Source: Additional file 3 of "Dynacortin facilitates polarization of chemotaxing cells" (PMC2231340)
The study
The authors ask whether dynacortin, an actin filament cross-linking protein, has a role in chemotaxis of the amoeba Dictyostelium discoideum. They film starved, aggregation-competent cells responding to the chemoattractant cAMP released from a micropipette, and also study purified dynacortin and actin.

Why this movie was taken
To see where dynacortin is near the cell surface. Wild-type cells express dynacortin fused to GFP (shown in grey; brighter means more GFP-dynacortin signal). Imaging is by total internal reflection fluorescence (TIRF), which shows mainly the layer of the cell next to the glass and greatly reduces signal from the cytosol. Objective 60x, NA 1.45, with 1.6x optivar. Single panel. Frames are stated to be 1 s apart, but some frames in the file are repeats, so elapsed time is uncertain. No clock or scale bar is given for the movie, and the position of the micropipette is not stated for it.

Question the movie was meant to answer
How is GFP-dynacortin distributed at the cell surface during chemotaxis, and does this change as the cell moves and changes shape?

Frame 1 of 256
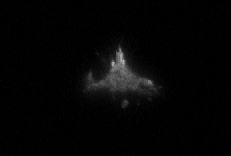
A starved Dictyostelium amoeba crawls toward cAMP by coupling surface receptors to its actin cortex: in work on this organism, receptor signalling promotes actin polymerisation in pseudopods at the front, while myosin II contracts the rear and sides. Cross-linkers such as dynacortin join filaments into a network that can resist and transmit these forces. The experiment asks where GFP-dynacortin sits in the cortex against the glass, and whether it redistributes as the cell changes shape.

Here one cell contacts the glass through a broad body and three projections, so it is spread in several directions rather than drawn into a single elongated axis. GFP-dynacortin forms a fairly even, grainy layer under the body but is concentrated in the narrow, pointed projection, in short streaks and a spot at its base, with a smaller focus near the end of one side arm. These are probably actin-rich protrusions where dynacortin binds dense filaments, though closer adhesion to the glass or thicker cortex would also raise the TIRF signal. The other side arm fades into haze at its edge, perhaps where membrane lifts off the glass. Small separate patches beside the body may be other contact points or left-behind fragments. A single frame cannot show which projections are extending or retracting, and the direction of cAMP is unknown.

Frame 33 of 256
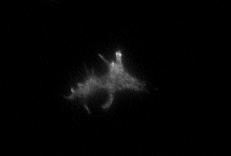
The amoeba is shifting its contact with the glass, advancing the arm on one side while withdrawing the opposite one. The advancing arm first reaches out as a thin, faint strip of cortex; the strip then fades in its middle, leaving its end as an isolated patch that spreads into a star shape and rejoins the body as a broad, ragged lobe. This probably means an arched pseudopod whose tip held the glass before the rest settled. GFP-dynacortin fills the lobe at about body level, with small bright foci only late, first along its flank edge and then at its leading margin. The opposite arm shortens, loses its focus and keeps a small dim hollow.

The pointed projection shortens slightly and becomes blunt as its streaks give way to bright foci at the tip, so it is more likely retracting or anchored than extending. Dynacortin enrichment therefore does not simply mark advance. The thin process beside it brightens while its tip stays put, suggesting a filopodium or retraction fibre coming closer to the glass. From the other flank the body puts out a new projection that lengthens and curves. The small patch next to it fades separately, so that patch was probably a passing contact or fragment.

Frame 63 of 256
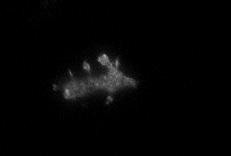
The amoeba keeps its lead on the side of the advancing lobe while the opposite arm withdraws further. The ragged lobe first fills out into a broad, rounded pad, then its main margin stalls as a separate patch of cortex appears beyond it, perhaps a new pseudopod touching down. GFP-dynacortin gathers in bright patches set back from the lobe's margin, which fade before a compact focus forms; that focus fades in turn as another arises nearer the front corner. The handover from one site to the next suggests brief local actin-rich assemblies rather than one travelling structure, though membrane moving closer to the glass could look similar.

The thin process beside the pointed projection swells into a club-shaped lobe, and another along the same flank widens into a patch. This makes a retraction fibre unlikely for the first; both were probably filopodia or edges of projections spreading onto the glass. The pointed projection narrows and dims, briefly showing a focus at its base, while the curved projection shortens and loses its visible contact bridge to the body. Body-level dynacortin remains fairly even, so enrichment is local and accompanies both spreading and withdrawal.

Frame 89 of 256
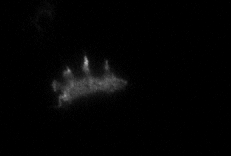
The amoeba is becoming more polarised, pulling its trailing end in to a smooth taper while the leading end keeps putting out small contacts. The old pointed projection disappears, the club-shaped lobe shrinks to a faint spike, and the curved projection fades away. Rear cortical contraction, known to involve myosin II, could drive this, though myosin is not labelled here. At the front, a patch touches down beside the leading lobe and merges with it, while the nearest thin flank process widens late into a bright-tipped patch.

The middle flank patch first spreads, then narrows to a spike as its tip lengthens slightly and GFP-dynacortin becomes strongly concentrated there. The club narrows but dims, so narrowing alone does not explain the enrichment; probably actin packs densely in one, while the other disassembles or lifts off the glass. The leading focus fades, returns and fades again before new foci form near the ragged front, supporting brief local assemblies over an even body layer.

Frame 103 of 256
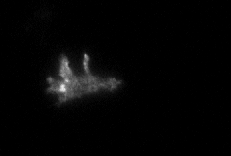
The amoeba now builds a large pseudopod from its front flank as its tail draws in. The small bright-tipped patch first spreads into a rounded pad, then lengthens into a broad lobe that merges with the body. Dynacortin is enriched throughout this lobe, to about 1.7 times the body level, unlike the earlier body-level one, probably because dense new actin offers more filaments to cross-link, though closer contact with the glass could contribute. The lobe lengthens progressively over several successive images, by about a tenth of the cell's length, as expected for steady protrusion rather than a sudden jump.

Dynacortin also brightens and then fades at the opposite front corner, while foci appear inside the contact area near the new lobe's base and the largest intensifies. Dense assemblies are therefore not confined to protrusion tips; these may be ventral actin foci, but actin is not labelled. The neighbouring spike dims, then becomes a slender rod with a tip focus, and the faint club vanishes. The tail shortens and narrows, its tip turning ragged, consistent with continued rear contraction and uneven release from the glass.

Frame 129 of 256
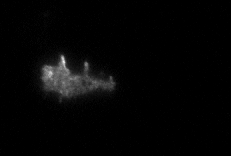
The amoeba redirects its advance: the large flank pseudopod stalls and withdraws while its forward side spreads into a new leading edge. A dynacortin-rich bulge grows from the lobe's base and, with small bright-tipped projections, progressively fills the notch at the front. By the end they form a rounded pad with a bright internal patch. The cell has probably shifted actin assembly from one pseudopod to its neighbour, reusing existing contact with the glass.

The older lobe lengthens slightly, then tapers and shrinks to a spike. GFP-dynacortin persists along its rear-facing edge and becomes concentrated in the spike, probably as the remaining filaments bundle under tension. Enrichment thus accompanies withdrawal as well as spreading. The large ventral focus quickly disperses, supporting transient assembly there.

The neighbouring rod loses visible contact at its base, probably where it arches off the glass, then regains a faint bridge, shortens and dims. The tail draws in further, leaving a small side spike.

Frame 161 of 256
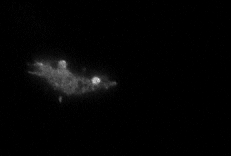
The amoeba extends its new leading edge while its tail stays almost in place, so it lengthens rather than moving forward as a whole. The rounded pad narrows into an oblique front that ends in two thin projections, probably filopodia or ridges of a pseudopod partly off the glass. Its dynacortin-rich internal patch spreads into streaks, then dims, leaving enrichment near the base of one projection. This suggests that cross-linked actin is remodelled as the front advances.

The spike left by the older lobe shortens and loses its bright edge, then reappears as a rounded, dynacortin-rich knob at the same place on the glass although the front has moved on. The rod also keeps its position, flares and nearly vanishes. On the opposite flank a small contact fades into haze and later returns at the same spot. These sites probably stay attached to the glass while actin there turns over.

Foci come and go at the tail tip, perhaps at anchoring points. Late on, a short bright streak just ahead of the tail rounds up into an intense patch. It could be a ventral actin assembly, a small protrusion pressing down or an endocytic cup; without an actin or membrane marker these cannot be separated. Strong enrichment is clearly not restricted to the front.

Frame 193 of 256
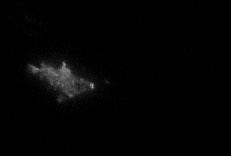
The amoeba now draws its tail in while the front holds about the same reach, so its footprint shortens after the earlier stretch. Withdrawal is quickest early, as the bright patch near the tail spreads, turns irregular and breaks into small foci while the tip beyond it disappears from the glass. Spreading alone does not exclude an endocytic cup, because Dictyostelium macropinocytic cups also expand before they close (PMC7614961). The break-up into scattered foci, without shrinking to a point, makes a transient ventral actin assembly more likely. Whether its breakdown helps release the tail is unknown. A compact dynacortin focus forms at the new tail tip soon after the break-up and fades, and another forms there at the end. A faint isolated contact appears behind it, perhaps a retraction fibre.

The flank knob narrows, then widens again into a dynacortin-rich lobe, brightest along its rear-facing edge. Enrichment then moves to its base and finally into a thin spike that dims, repeating the spread-and-withdraw cycle at this site. At the front, one projection thins to an isolated rod, then broadens into a patch joined to the body, probably a pseudopod settling. The opposite-flank contact also widens, without strong enrichment.

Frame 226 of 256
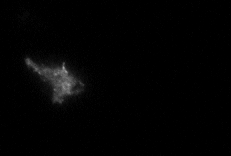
The amoeba spreads sideways through a new lobe on the flank opposite its spike, while its tail withdraws and its front arm becomes narrow and gains little ground. The small contact on the opposite flank spreads into a rounded pad, then broadens its connection to the body. GFP-dynacortin there stays at about 0.7 to 0.8 of the body level, so spreading again does not require strong enrichment. The front patch thins, loses its visible bridge to the body, then rejoins as a continuous arm, probably as an arched pseudopod comes down onto the glass. Its tip ends only about a tenth of a cell length beyond where it began.

The tail focus fades early as the tail shortens. A dim hollow already present in the rear stays at nearly the same place on the glass, and the tail edge draws in until only a faint rim surrounds it. The rear membrane may be lifting off the glass there. A contractile vacuole pressed against the cortex is another possibility, since this organelle gathers at the rear of migrating Dictyostelium (PMC9344532). Just ahead of the hollow, dynacortin foci build into an irregular cluster, then partly disperse, consistent with another transient ventral assembly. The flank spike persists with an enriched base, suggesting a stable filament bundle or anchored site.

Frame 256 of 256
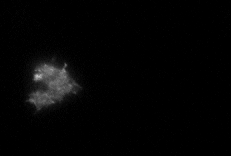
The amoeba ends with two competing fronts, as its narrow arm withdraws and the lobe on the opposite flank becomes a second broad pseudopod; its contact area on the glass grows by roughly 40%. Beside that lobe, a separate patch of cortex touches down, grows into a pad with a brighter rim, then merges with the body. This again suggests a pseudopod settling from above. Its GFP-dynacortin enrichment is brief and confined mainly to the rim, and the lobe stays at about 0.8 of the body level while still spreading.

The narrow arm dims and tapers from its tip as its base widens into a blunt lobe, so its earlier rejoining did not produce lasting advance. Foci appear on that lobe late, and one site grows into a strong patch at its margin beside the notch, probably a new actin-rich assembly whose fate is not seen.

The ventral cluster disperses. The hollow stays in the tail while the cortex around it thins into strands, as expected if the rear is peeling from the glass around it. The flank spike brightens without moving, then dims and bends, so its dynacortin turns over at a fixed site. Dynacortin thus combines a lasting cortical layer with changing local enrichment during both protrusion and withdrawal.

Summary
A Dictyostelium amoeba crawls by extending actin-driven pseudopods, attaching to the glass and withdrawing its rear; other work attributes much of the rear contraction to myosin II. Dynacortin cross-links the actin cortex in which these forces act. About 180 of the 256 frames are distinct, so the movie covers about three minutes if these are 1 s apart.

The cell began with projections in several directions (frame 1). By frames 33–63 one side led while the opposite arm withdrew, and by frame 89 the rear had tapered. A dynacortin-rich flank pseudopod grew by frame 103, then shrank to a bright spike as its neighbour became the new front (129). The front stretched ahead of a nearly stationary tail (161), which then withdrew (193). By frames 226–256 a second lobe competed with the narrowing front arm, the contact area widened, and the tail thinned into strands. The cell moved roughly one body length, mainly by alternating protrusion and tail withdrawal, with several pseudopods abandoned along the way.

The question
The movie answers this partly. GFP-dynacortin forms a grainy, fairly even layer throughout the cortex near the glass, with changing enrichment in some protrusions and foci. Enrichment appears in the pointed projection (frame 1), the flank lobe (103, about 1.7 times body level), the spike left as that lobe withdrew (129), the tail (193) and the front margin (256). Other lobes spread at about body level (33) or at 0.7 to 0.8 of it (226), so enrichment is neither required for spreading nor restricted to the front. The front third of the contact area is brighter than the rear third at some times (about 1.5-fold near frame 106) but not at others (226), so this cell keeps no steady front-to-rear gradient. In the companion TIRF movie a more persistently moving cell is at times brightest at its front, and the caption shared by both movies describes enrichment at the leading edge and at protrusions. The distribution does change as the cell changes shape. However, the unknown cAMP direction prevents relating it to the gradient, and without a membrane or volume marker, closer glass contact could explain some brightening.

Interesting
1. Several contacts become or appear as separate patches and later join the body (frames 33, 89, 256). Pseudopods may arch above the glass and settle. In other work about 75% of pseudopods make contact with the substrate and then expand outward (PMC3212573). I am fairly confident of the separate contacts, less so of the arch: the patch before frame 33 began as a continuous thin strip. Simultaneous TIRF and confocal imaging with a membrane marker would test it.

2. Dynacortin foci form inside the contact area, then disperse (103–129, 161–193, 226–256). They could be transient ventral actin assemblies; confidence is moderate. Expansion alone does not exclude endocytic cups. Co-imaging actin, a membrane marker, PIP3 and clathrin or an adhesion protein would separate assemblies from endocytic sites or closer contact, and actin inhibition would test dependence.

3. Some flank sites stay fixed on the glass while the cell moves past. One spreads and narrows repeatedly, with dynacortin persisting in its spike or base (129–256); the rod (about 75–159) and an opposite-flank contact (117–193) also dim and brighten in place. In other Dictyostelium work, oscillating actin foci on the basal surface often come from aborted pseudopods that remain attached to the substrate (PMC4758609), and these sites may be the same kind. Confidence is high for position and recurrence, low for mechanism; no regular period emerged here. Co-imaging an actin reporter and an adhesion protein without repeated frames, and laser-cutting the spike, would test turnover and tension.

